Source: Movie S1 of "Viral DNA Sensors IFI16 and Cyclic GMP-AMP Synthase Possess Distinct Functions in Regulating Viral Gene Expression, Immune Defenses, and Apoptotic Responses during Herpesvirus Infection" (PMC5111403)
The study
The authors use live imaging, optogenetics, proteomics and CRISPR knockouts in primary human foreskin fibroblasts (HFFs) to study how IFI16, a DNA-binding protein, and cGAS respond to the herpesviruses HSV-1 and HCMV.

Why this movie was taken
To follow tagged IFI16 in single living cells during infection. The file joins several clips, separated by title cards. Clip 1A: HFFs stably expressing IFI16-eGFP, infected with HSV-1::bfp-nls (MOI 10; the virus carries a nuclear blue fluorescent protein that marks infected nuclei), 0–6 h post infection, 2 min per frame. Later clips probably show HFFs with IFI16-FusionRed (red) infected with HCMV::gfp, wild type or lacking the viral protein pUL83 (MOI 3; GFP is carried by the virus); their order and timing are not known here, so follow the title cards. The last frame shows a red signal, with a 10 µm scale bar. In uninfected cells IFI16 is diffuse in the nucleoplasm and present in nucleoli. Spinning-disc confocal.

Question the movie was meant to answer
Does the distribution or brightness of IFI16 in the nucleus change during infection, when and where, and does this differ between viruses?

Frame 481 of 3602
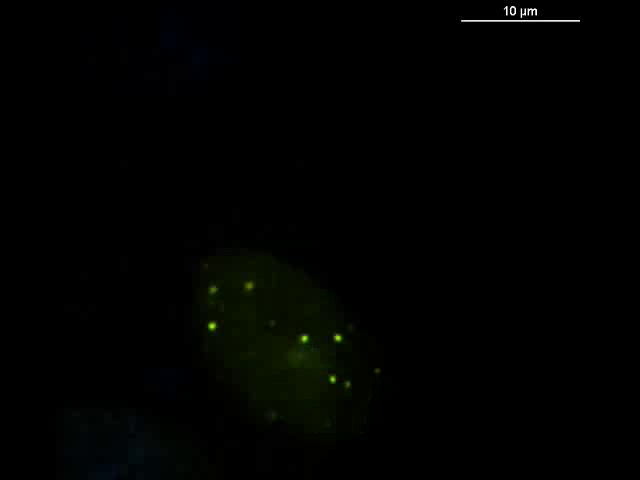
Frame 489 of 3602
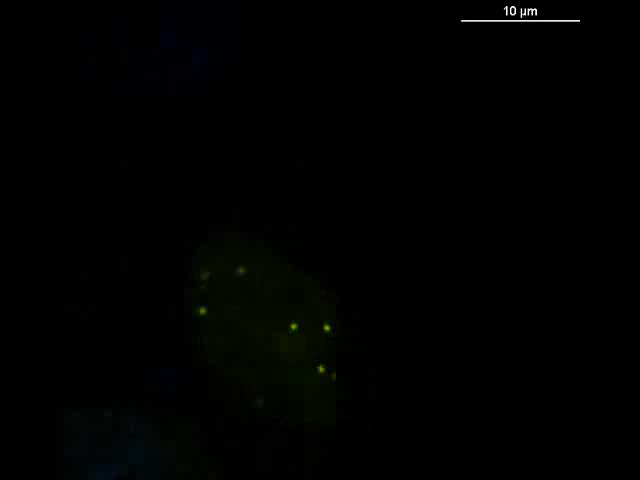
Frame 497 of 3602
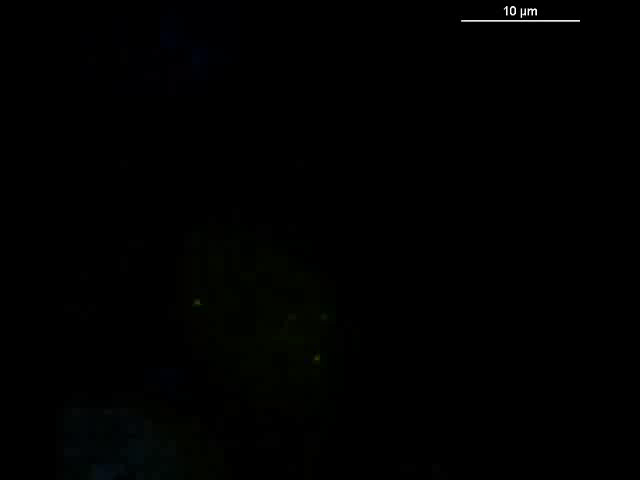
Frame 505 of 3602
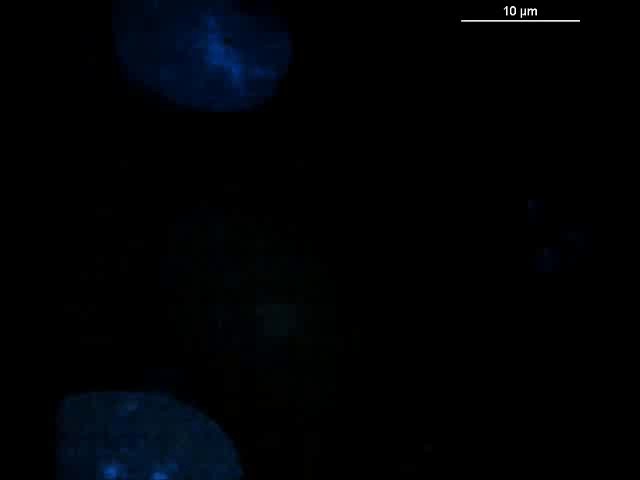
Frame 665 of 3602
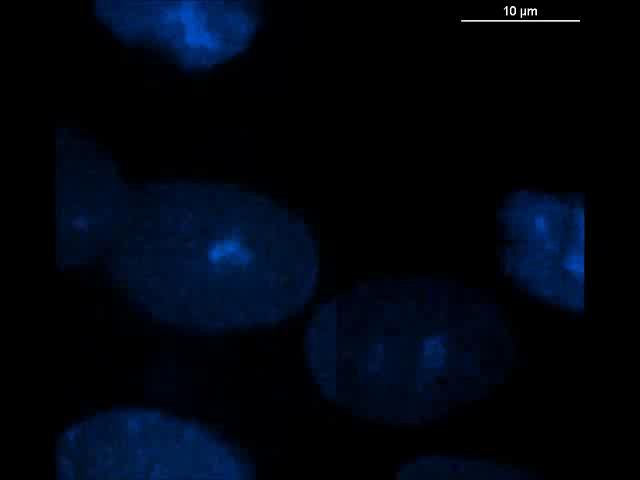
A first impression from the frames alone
IFI16 foci appear while the free IFI16 pool is collapsing. Seen: at 412 the nucleus has a full nucleoplasmic and nucleolar pool with only faint specks. At 481 it has sharp bright foci in an almost empty nucleoplasm, and by 497-505 the foci fade too. Established: a simple concentration-driven assembly should weaken as free protein falls. Inference: something other than IFI16 concentration probably triggers assembly, such as a change in the state of viral genomes, modification of IFI16, or ICP0 arriving at genomes. Degradation might also remove a free or inhibitory form first and spare the assembled form for a few minutes. This order is the least expected feature of the HSV-1 clip.

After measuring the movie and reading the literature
Antiviral sensor gathers into spots while being lost
In 4 of 4 measured nuclei infected with herpes simplex virus and followed through the loss, spots of the sensor protein IFI16 began before or early in the loss of the diffuse protein and kept brightening while it fell; in the two nuclei where it could be measured, the spots held only about 3% of the signal at their peak.

In the herpes simplex clip one fibroblast nucleus can be followed from a full IFI16 pool to none. The first reader saw bright foci in an almost empty nucleus and asked what could assemble them as free protein vanished.

The sequence is real, but the contrast was overstated. The nucleoplasmic level was flat until file frame 449, then fell tenfold by 498, about half an hour on the inferred clock. Foci began with about 96% of the pool present, and their sum peaked at about 65%. Of 14 tracked foci, 7 were clearly brighter late in the fall than early in it; 3 faded early.

Growth during loss was measured in 4 of 4 full-length IFI16 nuclei: two in this clip, one with the capsid-tagged virus and one with d106. They were chosen because the event was visible. One d109 nucleus lacks it, as do the 4 well-segmented mock frames; 8 of 12 mock frames could not be used. Masking is unlikely, since 137 of 152 pasted foci were recovered.

At their peak the foci held 3.3% and 2.7% of signal in the two nuclei measured, while 36-37% had gone. Visible foci in that plane do not account for the loss.

One attractive idea fails. Foci seemed to outlast the pool, as if protected. In the followed nucleus they stood at 50% of peak when the pool was at 21%, but at the end at 8% against 9%. In the capsid-tagged case they ended below the pool (8% against 19%), in d106 about level and then below, and in the neighbour the order was mixed. Only PY-fragment foci plainly remain after their pool, in one nucleus.

The paper reports most of this. Figure 1A appears to show this nucleus, and the text names puncta and degradation phases. It reports about 23 puncta whatever the viral dose, overlapping centromeres and ICP0, only with functional ICP0. The HIN fragment forms such foci without being degraded. New binding sites made by ICP0 activity would therefore attract IFI16 with no rise in concentration. That is the favoured cause, but ICP0, centromeres and genomes are not imaged in these live cells, and FRAP, z-stacks and proteasome inhibition are missing.

What is left beyond the paper's prose, which says signal diminished once puncta were maximal, is the overlap and the small share. The overlap can be seen by eye in Figures 1A and S2. Figure S1, the mock control, was not opened, and two likely earlier reports could not be. This is a small refinement of a published sequence.

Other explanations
1) Foci hidden earlier by bright background or focus: 137 of 152 pasted foci recovered and the pattern is seen in 4 nuclei; small z shifts of single foci not excluded; 5%. 2) Change of state of viral genomes: dose-independent number and centromere overlap argue against it as main cause, but genomes are not imaged; about 12%. 3) Degradation removes a free inhibitory form and so releases assembly: d106 foci begin with the pool undiminished (55-56) and HINAB forms foci without degradation; about 8%. 4) Redistribution from nucleolus to foci: nucleoli do dim in the same frames, but foci hold about 3% of signal at peak (2 nuclei); contribution possible, not a full account. 5) IFI16 phosphorylation (PMC10359621): not testable here; about 5%. A fall in free protein rules out only assembly limited by total concentration; new high-affinity sites need no rise, and most growth occurs while much of the pool remains.

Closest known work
Nearest: PMC5111403 (opened), the source: same cells, puncta then degradation, centromere and ICP0 overlap. Left as new: only the measured overlap in time (4 of 4 nuclei) and the roughly 3% share in foci (2 of 2 nuclei). PMC6343039 (opened passages): says IFI16 localises to numerous foci coincident with ICP0 and is then degraded, citing earlier work; no pool kinetics in passages read. PMC10359621 (opened passages): IFI16 condensation by DNA and phosphorylation; summarises rim puncta, nucleoplasmic puncta, then degradation; its passages use an ICP0 RING mutant, so no simultaneous loss. PMC3447814 (opened passages): ICP0 breaks down centromeres and draws coilin, fibrillarin and SMN there; IFI16 not in passages returned. PMC3497734 and PMC4702556: tried, not in the open collection, so earlier live kinetics cannot be excluded. PMC4223080, PMC5757968: search results only.

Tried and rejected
Rejected: masking by background (137 of 152 recovered); gross refocus during onset; repeated frames or saturation; bleaching as sole cause of a tenfold loss in half an hour (mock well-segmented medians drifted only 58 -> 47 over hours, d109 49-59). Withdrawn: my earlier general claim that foci are the last to go. Against or weak: neighbour pool already drifted 50 -> 42 before its foci, and S2C 78 -> 72. Mock segmentation failed in 8 of 12 frames (2 no nucleus, 6 small masks); 4 of those 6 gave detections, two with >40 units (6 at 2675, 3 at 2885), presumed nucleolar edges but not checked. d109 gave 11-20 faint detections per frame, maximum 28, presumed noise. First runs on late S2C frames and d106 used wrong regions and were redone. S3A numbers after 261 unreliable.

